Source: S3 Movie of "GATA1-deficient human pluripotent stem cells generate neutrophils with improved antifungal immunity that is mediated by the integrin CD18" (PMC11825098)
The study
The authors make neutrophils (iNeutrophils) from human induced pluripotent stem cells (line IISH2i-BM9), delete chosen genes with CRISPR-Cas9, and test the cells' responses to the fungus Aspergillus fumigatus, to fungal cell wall particles and to chemoattractants.

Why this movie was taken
It is part of the tests of what the integrin CD18 (gene ITGB2) does in these cells. No fungus is present. Left panel: GATA1-KO iNeutrophils, the parental control. Right panel: GATA1-KO/CD18-KO iNeutrophils. Cells were stained with calcein (white/grey, fluorescence) and placed in a microfluidic device coated with fibrinogen, fibronectin and collagen IV; the chemoattractant LTB4 forms a gradient, higher at the bottom of the image. Yellow lines are computed tracks of the quantified cells; the small reddish marks on cells are not explained. 10x objective, one image every 30 s; the printed clock runs 00:00 to 51:00 min (the caption says 45 min). Scale bar 100 µm.

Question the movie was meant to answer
How do iNeutrophils with and without CD18 move in an LTB4 gradient, in direction, speed and distance?

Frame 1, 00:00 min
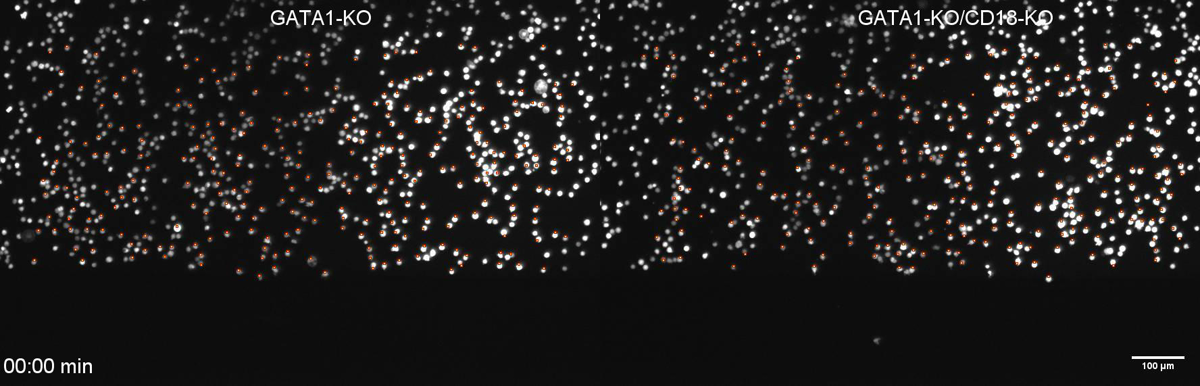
These are human iPSC-derived neutrophils poised to crawl toward LTB4, a lipid attractant that neutrophils also release themselves to recruit one another. In neutrophils generally, LTB4 binds the Gi-coupled receptor BLT1; signalling through PI3K and Rac builds an actin-rich front facing the source, while RhoA and myosin contract the rear. The same signalling activates β2 integrins, CD18 paired with a CD11 subunit, which couple the actin flow to the substrate. Mac-1 (CD11b/CD18) binds fibrinogen in this coating, whereas fibronectin and collagen IV can also engage β1 integrins. Both populations lack GATA1, a factor needed for eosinophil and erythroid fates (eosinophils: PMC5522844), so CD18 is the intended difference. The experiment therefore asks whether losing it costs the cells their sense of direction, their traction, or both.

At time zero, the cells of both genotypes are mostly round and show no consistent front or tail, and they sit in a band whose edge borders an almost empty zone toward higher LTB4. One faintly stained CD18-KO cell already lies about 140 µm beyond that edge, so at least part of the zone is open to cells. The neutrophils retain calcein, which indicates live cells with intact membranes; brightness differences across each field probably reflect illumination or dye loading. The similar starting positions make later advance comparable, but nothing yet shows how well either genotype adheres or senses LTB4.

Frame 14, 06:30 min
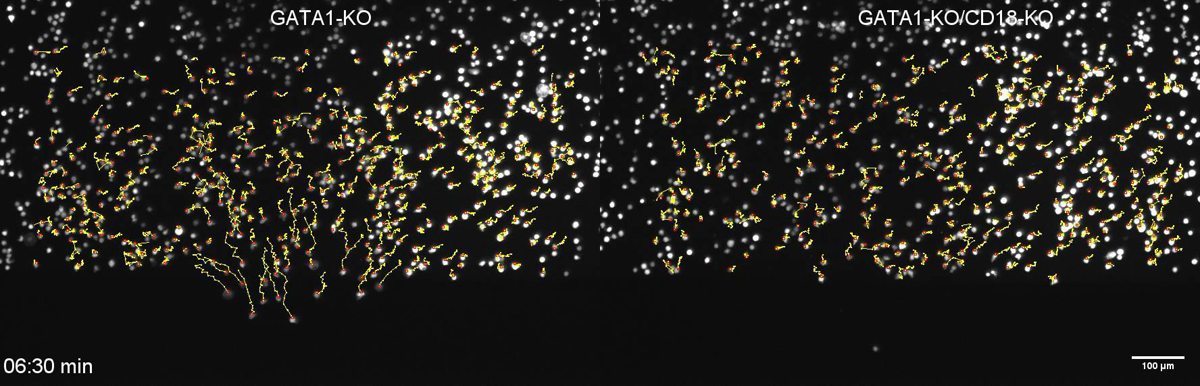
The GATA1-KO neutrophils have begun chemotaxis, while the CD18-deficient cells have not visibly done so. Within a minute, a few control cells at the band's edge move toward higher LTB4. By 3 to 4.5 minutes cells behind and beside them follow, leaving long, fairly straight tracks at roughly 10 to 20 µm/min, which is typical of crawling neutrophils. Their persistence suggests a stable front-rear axis with adhesion that grips and releases efficiently.

The response is local: most other control cells have barely advanced, and tracks from the flanks converge on the leading group. This could reflect an uneven early gradient, or LTB4 released by the leaders and relayed to neighbours; the movie cannot separate these.

CD18-KO cells make only short, jittery displacements, and their edge stays put. Cells throughout both panels, including those at the far margins, shift toward the source together by about 1 µm/min, so most of the CD18-KO cells' small net gain is probably passive drift rather than a response. Lost β2-integrin traction is the likely cause of their inaction, but impaired polarisation or a slower-forming gradient remains possible.

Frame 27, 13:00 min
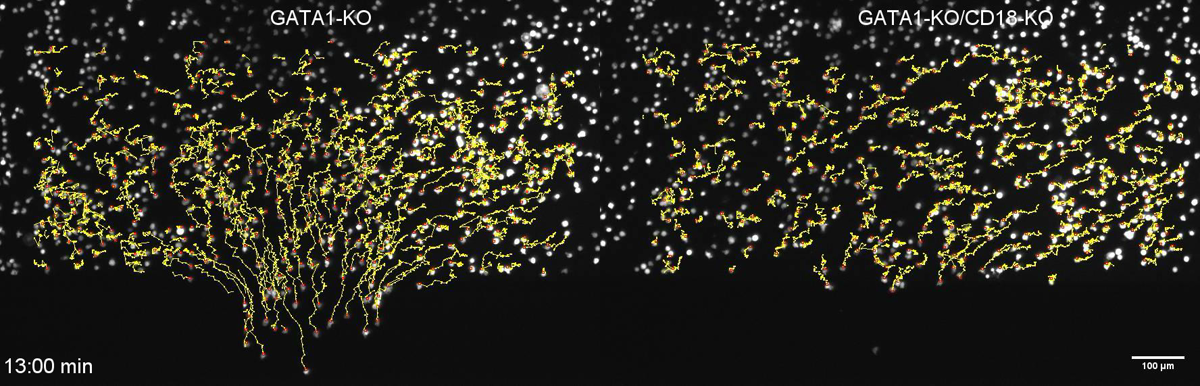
The GATA1-KO neutrophils are expanding their advance from a few leaders into a collective one, as recruitment spreads back into the band and sideways. The foremost cell gains about 100 µm, a steady 15 µm/min or so, while cells well behind the edge lengthen their tracks toward higher LTB4. Flank cells first run almost sideways along the edge, then curve in, and several bunch together by 12 to 13 minutes. A gradient varying only along the band-to-source axis should give parallel tracks, so this convergence probably means that LTB4 enters through an opening ahead of the leaders; wild-type iNeutrophils and primary neutrophils converge in the same way in the study's companion LTB4 movie. LTB4 relay, which widens neutrophil recruitment toward other attractants (PMC5507070), could add to this but is not needed.

The CD18-KO cells still barely pass their starting edge. Right-flank cells slant toward the middle at about 2 µm/min, but left-flank cells slip the same way, away from the middle, at almost 1 µm/min, and cells at the margins of both panels share this bias. A common drift or slow flow acting on loosely held cells therefore explains much of the slant. A few cells near the edge make longer runs, yet sensing of the gradient is not shown in these cells so far.

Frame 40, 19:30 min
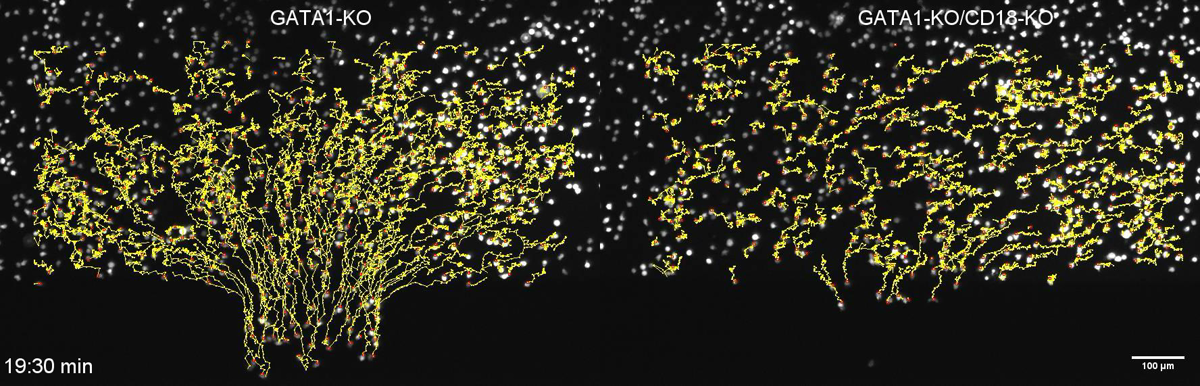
The GATA1-KO neutrophils now stream toward LTB4 as a column about 260 µm wide, fed from both flanks. Flank cells crawl along the band's edge, then turn sharply and follow nearly parallel paths, so the stream probably fills an opening between device walls, and the near-empty zone on either side is likely inaccessible. Near the mouth the cells still advance at about 10 µm/min. Roughly 130 µm and more into the passage, however, they slow to some 2-4 µm/min, turn sideways and leave tangled tracks. The foremost cell stops at 13:00, backs up by about 20 µm and hovers, although a neighbour runs on out of view by about 16:30. These cells still move, so they have lost direction more than motility. A flatter gradient, receptors saturated at higher LTB4 (known to blunt steering, PMC7066204), or crowding could explain it.

The CD18-KO cells are beginning to follow, and a few cross the edge by 30-50 µm, one at roughly 5-8 µm/min. They emerge near the middle, which suggests that some sense the source and crawl slowly, perhaps through β1 integrins or weak adhesion. Left-flank cells still do not move toward the middle, so the slant of right-flank tracks proves little. Most hardly advance, and a polarity defect is not excluded.

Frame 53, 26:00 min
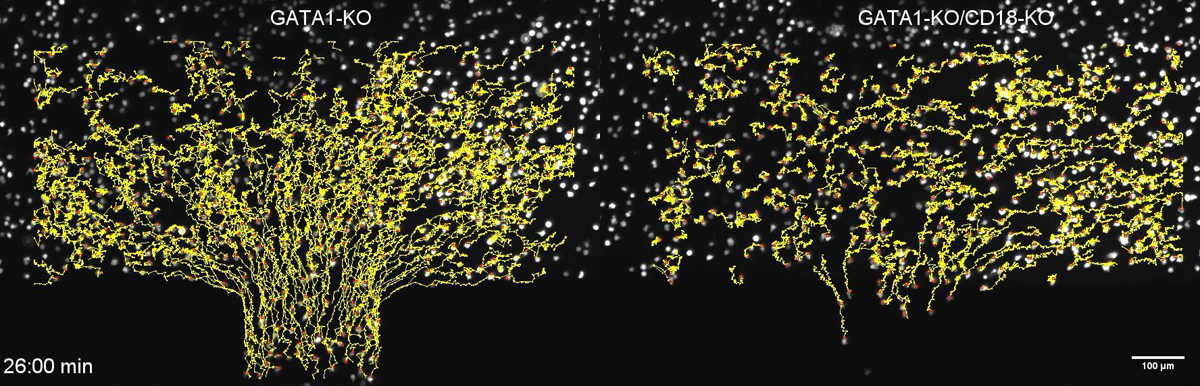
The GATA1-KO neutrophils have settled into sustained recruitment, with cells from deeper in the band and from both flanks entering the passage. The stream keeps its width as it thickens, and cells follow straight lateral limits, which strengthens the case for walls. Its advance is slowing, though: cells in the passage now gain about 4 µm/min on average, against about 11 µm/min at 6.5 to 13 minutes, and deep in it they bunch and wander, with only some reaching the image border. Farther out, many control cells leave tangled, winding tracks. They can move but steer poorly there, probably because the gradient is shallow, as in chemokinesis.

A few CD18-KO cells are gaining ground. The leader advances about 70 µm, averaging roughly 10 µm/min: an early run near 15 µm/min, several minutes at about half that, then a short final spurt. It keeps to one side of the opening, probably along the wall, where extra contact might help a cell with weak grip. Its neighbours advance only some 20-30 µm. Direction therefore survives in some cells, and the leader's best run approaches control speed, so polarity and actin-driven propulsion can operate without CD18. Intermittent grip, perhaps through β1 integrins, would explain the uneven pace, though unstable polarity could too.

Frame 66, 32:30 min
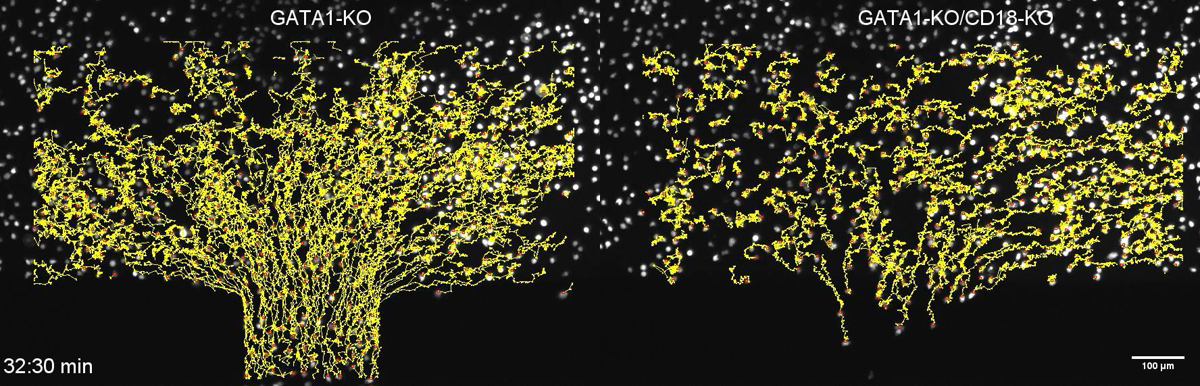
The GATA1-KO neutrophils keep entering the passage from the flanks and deeper in the band, but their advance is weakening. Cells approaching the mouth gain about 3 µm/min, half their rate at 6.5 to 13 minutes, and those inside gain about the same, with many turning sideways or back. The denser tracks accumulate over time, so they hide this decline. Movement itself falls less than progress, which points to poorer guidance: the LTB4 gradient may be flattening, the cells may be desensitising, or the most responsive cells may already have gone. In other microfluidic work, neutrophil recruitment toward fMLP also levels off, probably as the attractant change that cells sense fades (PMC5507070).

The CD18-KO leader stays nearly put throughout, while a few cells behind it advance about 20 µm. Left-flank cells, which earlier slipped away from the opening, now move toward it slightly, while right-flank cells continue to approach. That reversal is the first sign that flank movement includes guidance as well as drift. It still rarely becomes sustained entry. The leader's stall could reflect weak traction without β2 integrins, lost polarity, or failed detachment, but control cells also lose progress at this depth, so the local LTB4 signal may contribute.

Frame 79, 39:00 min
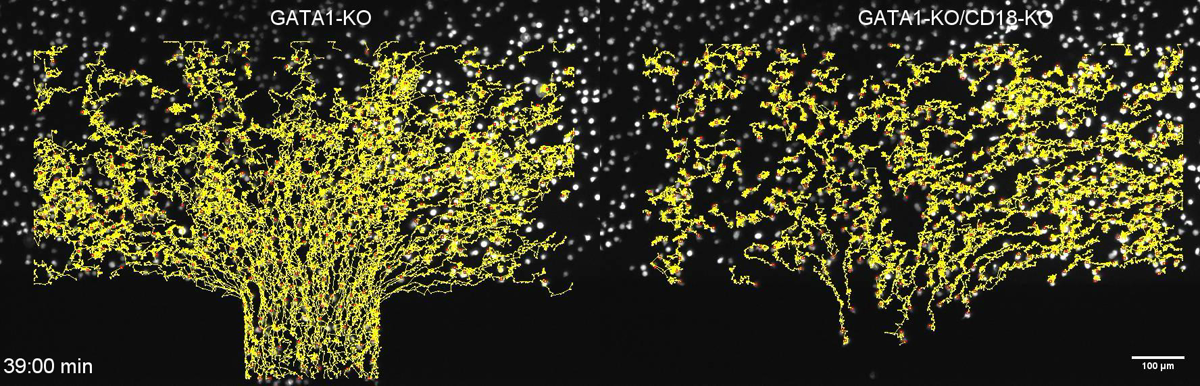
The GATA1-KO neutrophils still include fast, guided cells, although the population has slowed. One cell on the right flank crawls along the band's edge to the corner between about 32:30 and 37:00, covering roughly 100 µm, or just over 20 µm/min. In that cell actin protrusion, adhesion turnover and rear retraction stay coupled, with integrins containing CD18 probably supplying much of the grip. It is an exception: cells nearing the mouth now average about 2 µm/min toward LTB4, so it rules out universal exhaustion but not a fading gradient or partial desensitisation.

The CD18-KO leader again holds its place. A follower creeps about 30 µm along the same side of the passage, and another cell on the opposite side gains some 40 µm. In mid-passage a close pair comes to nearly the leader's depth, then shifts sideways and back. That pair is motile without advancing, so simple adhesion to one spot cannot explain every halt. Flank cells on both sides now tend to move toward the opening at about 1 µm/min, which makes guidance without CD18 more convincing than before. The gap is mainly in sustained, effective displacement; the tracks still cannot separate weak traction from unstable polarity.

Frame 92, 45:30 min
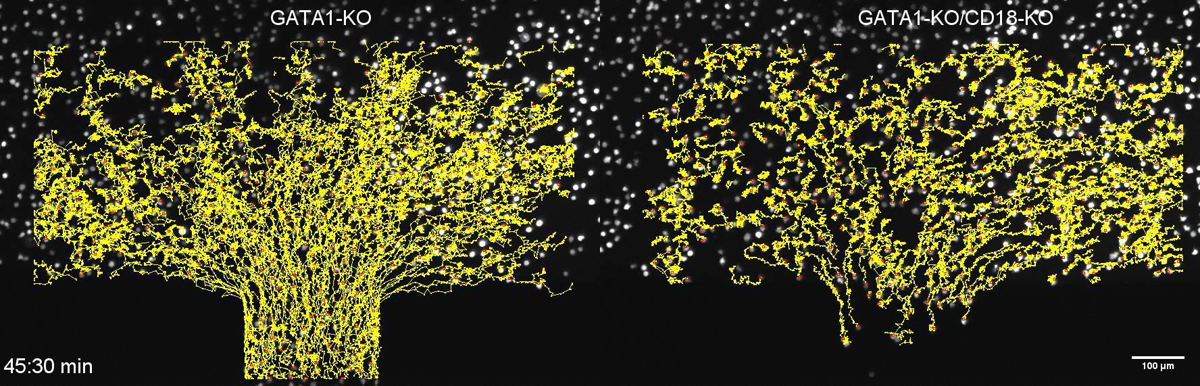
The GATA1-KO neutrophils still feed the passage after 45 minutes, but slowly. New paths narrow a gap beside its left wall, so cells now use nearly its full width, and right-flank cells keep bending in at the corner. Cells lie just beyond where the tracks end abruptly, so some have passed out of the tracked region, though several linger there and drift sideways. Progress toward LTB4 averages about 2 µm/min both near the mouth and inside, and left-flank cells no longer converge on it. Cells still move at several µm/min, so motility outlasts guidance, as expected if the gradient is flattening or receptors are less responsive.

The CD18-KO cells now show clearer guidance than before: on the left flank about three in four move toward the opening, at roughly 1.3 µm/min, and one follower gains some 30 µm along the passage side. The tracked leader stays put. The mid-passage pair swings about 40 µm from side to side without going deeper. Followers are still being guided, so a wholly lost gradient is unlikely, yet the foremost cells do not convert movement into advance. Poor β2-integrin traction could cause this, but sideways wandering fits lost steering or saturated receptors at this depth at least as well.

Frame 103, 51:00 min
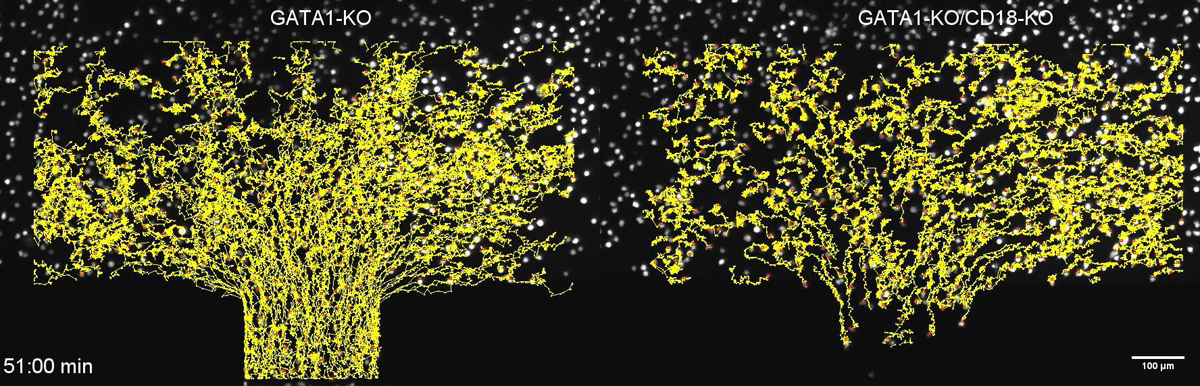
The GATA1-KO neutrophils are still entering the passage at the end of the movie, at little more than 2 µm/min on average near the mouth, and cells inside make almost no net advance while still moving. LTB4 therefore remains a usable cue for some cells after 50 minutes, but recruitment has clearly declined from its early peak.

The CD18-KO neutrophils stay active but gain little ground. The tracked leader remains stalled and the pair beside it keeps shifting without going deeper, while cells behind the mouth and on both flanks creep toward it; on the left flank about four in five now do so. About a dozen tracked cells lie beyond the old edge. Many of the others add short, winding steps, and a few briefly look elongated, so the stall is not general paralysis. Some of that jitter may be tracking noise.

Overall, CD18 loss spares rough direction in many cells but sharply limits early speed and total distance. Near the mouth the two genotypes end with similar slow progress because the control has slowed, so the difference was made mostly in the first half hour. Weak β2-integrin traction fits best; unstable polarity or failed rear release would need adhesion or cytoskeletal imaging to exclude.

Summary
Neutrophils sense LTB4 (in other work, through BLT1), polarise with an actin-rich front, and need grip to turn actin flow into displacement. At 00:00 both populations are mostly round and unpolarised. Within minutes, GATA1-KO cells at the band's edge crawl toward LTB4. By 13:00 cells deeper in the band and on the flanks follow, the leader moving at about 15 µm/min. They form a stream about 260 µm wide with straight limits, probably a walled passage. From 13:00 the foremost cells slow, turn and wander deep in it, though some leave view. Mean advance in the passage falls from about 11 µm/min (6.5 to 13 minutes) to 3 or less after 26:00, while cells keep moving; one flank cell still exceeds 20 µm/min between 32:30 and 37:00. So guidance fades more than motility.

CD18-KO cells make mostly short, jittery steps. Their early slant is largely a drift shared by both panels. A few enter the passage from about 16:00; one advances about 70 µm between 19:30 and 26:00, then stalls. From about 26:00 cells on both flanks creep toward the opening.

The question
The movie answers partly. Early speed and total distance differ clearly: in the first 13 minutes cells near the mouth advance at 5-6 µm/min in the control and about 1.5 µm/min without CD18, part of it drift, and at 51:00 only about a dozen tracked CD18-KO cells lie beyond the old edge. Direction is less clear. Before 19:30 the CD18-KO left flank moves away from the mouth; after 32:30 about 80% of its cells move toward it, at roughly 1 µm/min, so rough sensing survives but shows late. Poor β2-integrin traction fits best but is not shown. Winding tracks mix weak steering with jitter, the gradient is not visible, and this is one field per genotype without rescue.

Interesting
1. One CD18-KO cell reached near-control speed briefly at 19:30 to 22:00, and it and a follower keep to one side of the passage. Wall contact, β1 integrins or weakly adhesive crawling could support it, or it could be incompletely edited. Moderately sure of the run, unsure of the cause. Test: β1 blockade, channels of different width, and CD18 staining of the cells that advance.

2. Cells of both genotypes lose directed advance about 130 µm past the edge, and some wander sideways there. Control cells still make slow net progress; the CD18-KO cells make almost none. Saturated receptors at higher LTB4 (known to blunt steering, PMC7066204) or a flatter gradient could act on both, with poor grip adding to it. Moderate confidence in the shared slowing, low in the cause, as CD18-KO cells are few and control cells crowd. Test: a gradient tracer, varied LTB4 dose and an actin reporter.

3. Control guidance declines after 20 minutes while the CD18-KO flanks become better aligned. Progress of GATA1-KO cells near the passage also falls late in the companion movie. Gradient decay, desensitisation or departure of the best responders could explain the control; a slower-forming gradient, or weaker LTB4 relay, could delay the CD18-KO cells. Low confidence. Test: image a gradient tracer in both devices, inhibit LTB4 synthesis, and mix differently labelled genotypes in one device.

